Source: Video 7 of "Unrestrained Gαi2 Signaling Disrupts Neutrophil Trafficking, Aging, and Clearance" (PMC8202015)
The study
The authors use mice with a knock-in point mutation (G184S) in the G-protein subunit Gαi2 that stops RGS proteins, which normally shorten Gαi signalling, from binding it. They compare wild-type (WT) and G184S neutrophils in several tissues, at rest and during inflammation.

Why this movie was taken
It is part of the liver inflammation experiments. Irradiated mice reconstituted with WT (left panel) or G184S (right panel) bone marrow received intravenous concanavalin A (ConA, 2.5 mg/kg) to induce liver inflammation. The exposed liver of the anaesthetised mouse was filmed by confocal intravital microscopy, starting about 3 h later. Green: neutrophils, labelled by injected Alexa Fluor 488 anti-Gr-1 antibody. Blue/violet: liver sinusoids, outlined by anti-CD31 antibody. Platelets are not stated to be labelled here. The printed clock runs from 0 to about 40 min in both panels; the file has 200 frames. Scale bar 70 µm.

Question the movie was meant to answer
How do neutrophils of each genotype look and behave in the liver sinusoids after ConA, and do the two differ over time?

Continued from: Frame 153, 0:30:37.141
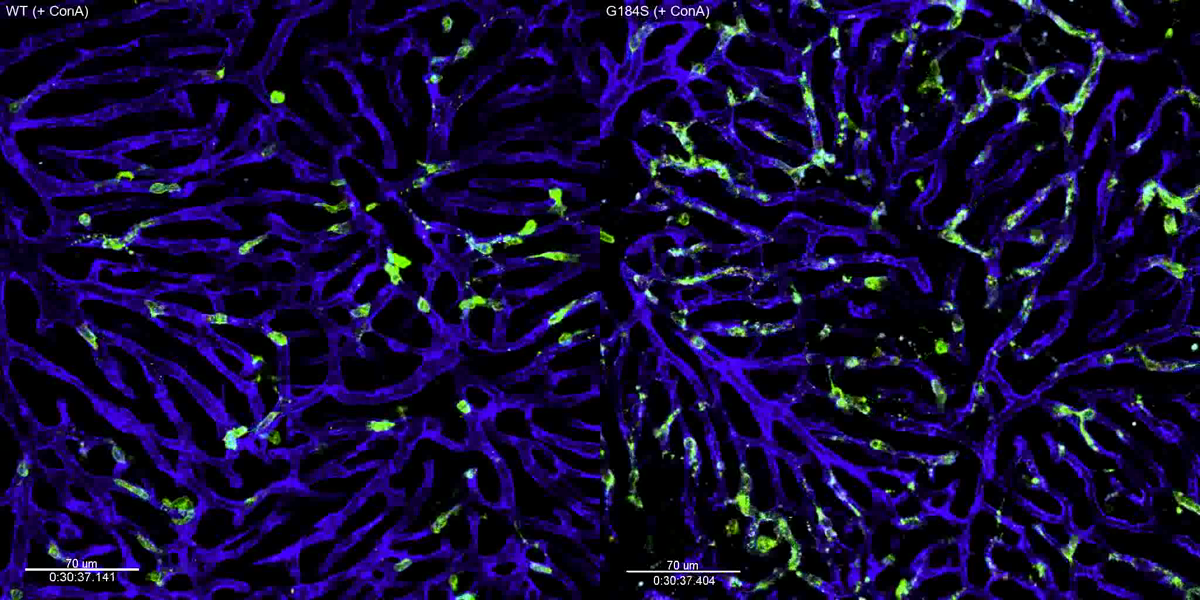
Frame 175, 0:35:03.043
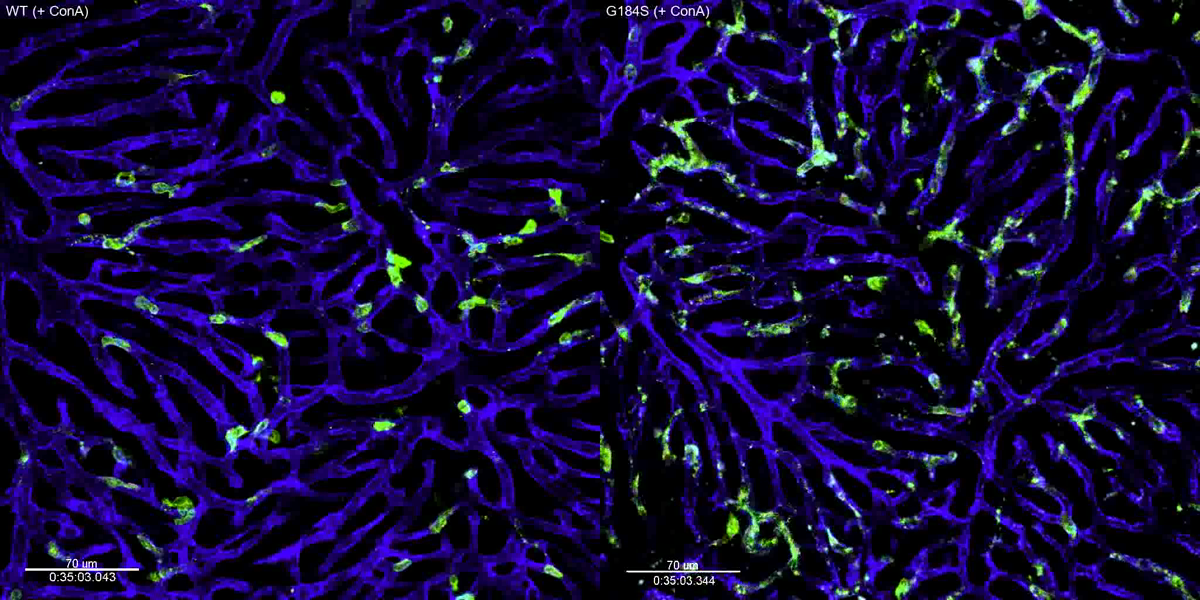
G184S neutrophils keep redistributing: some gatherings break up while others persist or grow. At the branched mass beside the field's edge, bodies draw out along a connecting sinusoid over about three minutes and leave the junction thinner. Labelled bodies instead fill one sinusoid into a train about 50 µm long, and others crowd a nearby junction on both sides of a narrow connection. The star-shaped group persists and broadens. Congestion therefore looks patchy and partly reversible, more like local traffic jams or shared chemoattractant cues than one expanding swarm. Platelets or clot could contribute but are not labelled here.

One G184S cell comes into view at a bend, folds around it, then straightens to about 40 µm long in the next sinusoid, advancing roughly 30 µm in 85 seconds. Its front and rear remain coordinated, so prolonged Gαi2 signalling does not prevent fast turning.

In WT liver, one cell shifts about 15–20 µm and a few others less; most remain arrested, without comparable trains.

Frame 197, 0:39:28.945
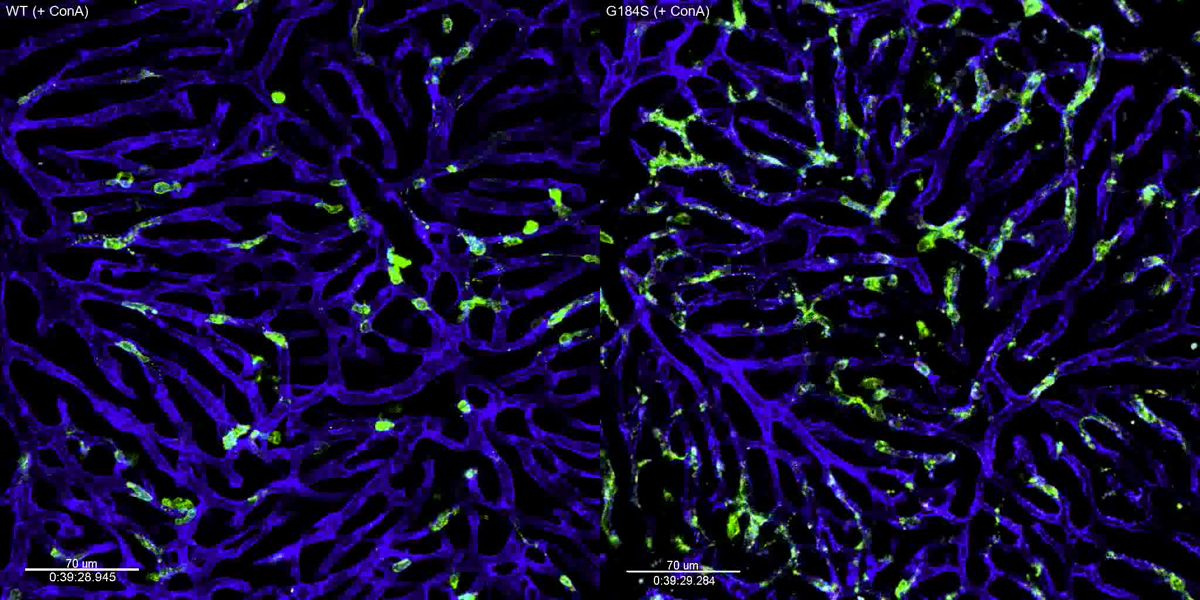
G184S neutrophils remain crowded in the sinusoids, but their gatherings still exchange cells. The junction mass near the larger vessel, which had split, thickens again as a body from the adjoining sinusoid apparently joins it, and a train of cells reaches the junction that held the early branched profile and makes a new X-shaped mass there. The star-shaped profile meanwhile shrinks as its upper arm empties, so no gathering proves a one-way swarm. The total labelled area hardly changes now, so cells are being redistributed more than added. A separate cell crawls about 35 µm in just over two minutes inside a wider vessel, then stops at its junction.

In WT liver, one cell crawls about 25 µm, and a thin Gr-1-positive strand appears in another sinusoid, so stretching is again not exclusive to G184S. Most WT cells remain arrested and separate.

Across these two fields, G184S now differs most in crowding and in cells joined into long trains; single stretched profiles are only modestly more common than in WT. The fastest crawlers of both genotypes match, although more G184S cells move. Prolonged Gαi2 signalling might enhance adhesion or chemoattractant responses, but greater neutrophil supply or platelet-rich obstruction could contribute.

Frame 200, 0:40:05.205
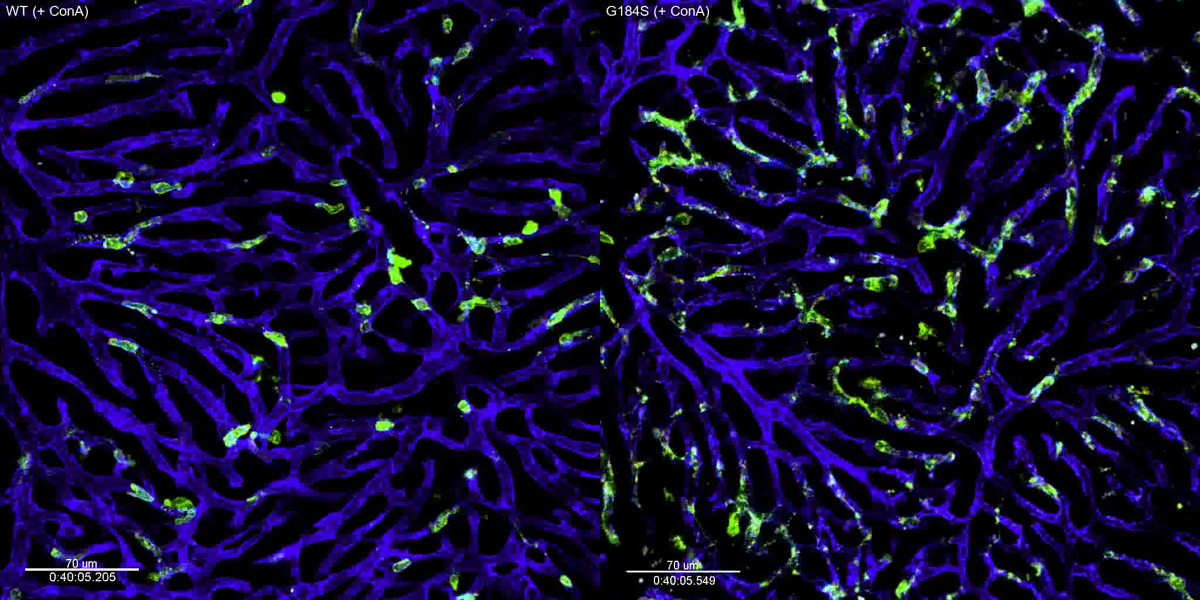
A G184S neutrophil doubles back in the movie's last half-minute. It sits compact at a sinusoid junction with a narrow tail pointing up the branch it had come down minutes before. That tail thickens, and within a single frame interval of about 12 seconds the main body lies some 18 µm back up the branch, leaving part of its label as a hook at the corner. The tail thus becomes the front, a reversal of polarity. The final jump is much faster than the crawling seen elsewhere, so myosin-driven recoil along the still-attached tail is a better guess than steady actin protrusion; neither is labelled, and splitting of the cell or of two touching cells is possible. The hook resembles the earlier strand, so label left at bends recurs, though one more cell cannot tie it to prolonged Gαi2 signalling. Elsewhere in G184S liver, an arched train draws out slightly, while the larger junction masses persist.

In WT liver, the strand in a narrow sinusoid thickens, probably as a cell body moves into it, while most neighbours stay arrested and separate. The fields thus end with both genotypes able to crawl, but G184S neutrophils more crowded and in contact. More fields and mice are needed to show whether Gαi2 regulation causes this.

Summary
After ConA, liver sinusoids hold neutrophils by adhesion and narrow lumens, while chemokine receptors probably guide crawling through Gαi2. RGS proteins normally curtail that signal; G184S Gαi2 escapes them. Neutrophils already occupied both livers at 0:00. Most WT cells stayed arrested and separate for 40 minutes, but a few patrolled, crawling at about 10–14 µm/min and turning back along the same sinusoid (3:13–7:03).

G184S profiles were more numerous and more often elongated from the start, and more of these cells moved, although the steady crawlers of both genotypes were about equally fast. From 14:18 to 20:21 one squeezed through a narrow connection and freed itself, apparently leaving a membrane strand behind. Some branched profiles separated into several bodies by 10:28, so touching cells explained part of the odd shapes. The G184S labelled area stayed level until about 14 minutes, then rose by roughly half by 30:37 and levelled off, while WT declined slightly. From about 25:35, gatherings formed at sinusoid junctions; some split, shrank or regained cells through 39:29, and larger masses persisted at 40:05. This fits real accumulation in patchy, partly reversible crowds rather than one expanding swarm.

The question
The movie answers partly. Both genotypes lodge and crawl within sinusoids, and the two fields diverge over time: G184S labelled area reaches about 1.5 times its starting value while WT stays near 0.95. Profiles longer than 25 µm, mostly trains of touching cells, become about three times as common in G184S as in WT by the end, whereas the early difference in single-cell elongation narrows. G184S positions also turn over faster: after five minutes about half of the labelled area is still labelled, against about 70% in WT. Peak crawling ability does not separate the genotypes. One field per genotype, merged profiles and no pre-ConA frames leave the cause open: prolonged Gαi2 signalling, greater neutrophil supply or platelet-rich obstruction could each contribute. A companion movie of the same study shows more platelet signal in its G184S field, again only one field.

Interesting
1. A G184S cell apparently left a hooked membrane strand at a narrow crossing (17:19–25:35), and a companion movie shows another G184S cell leaving a fragment. Late rear release might shed adhesive membrane and produce some Gr-1-positive specks. CD31 signalling promotes rear detachment in extravasating neutrophils (PMC10431918), so the injected anti-CD31 antibody might itself matter in both genotypes. Confidence is moderate for the remnant, low for a genotype effect. Cytosolic and membrane reporters, a different vessel label and blinded counts would test it.

2. G184S gatherings favour junctions and exchange cells (25:35–39:29) while the whole field gains cells. They could mark local chemoattractant sources or slowed flow. Confidence is good for turnover and gain, low for cause. Labelling platelets and fibrin, tracing plasma flow and blocking LTB4 or CXCR2 could separate these.

3. Some WT cells keep the same places from 0:00 to 40:05 while neighbours patrol; about a quarter of the first frame's WT label stays in place nearly throughout, twice the G184S share. They could be firmly adherent, trapped, dying or Ly6C-positive monocytes. In endotoxaemic liver, sinusoidal adhesion depends strongly on CD44 binding hyaluronan (PMC4330908). Confidence is fairly high for the persistence, low for identity. Ly6G-specific antibody, a viability dye and separate CD44 and integrin blockade would help.

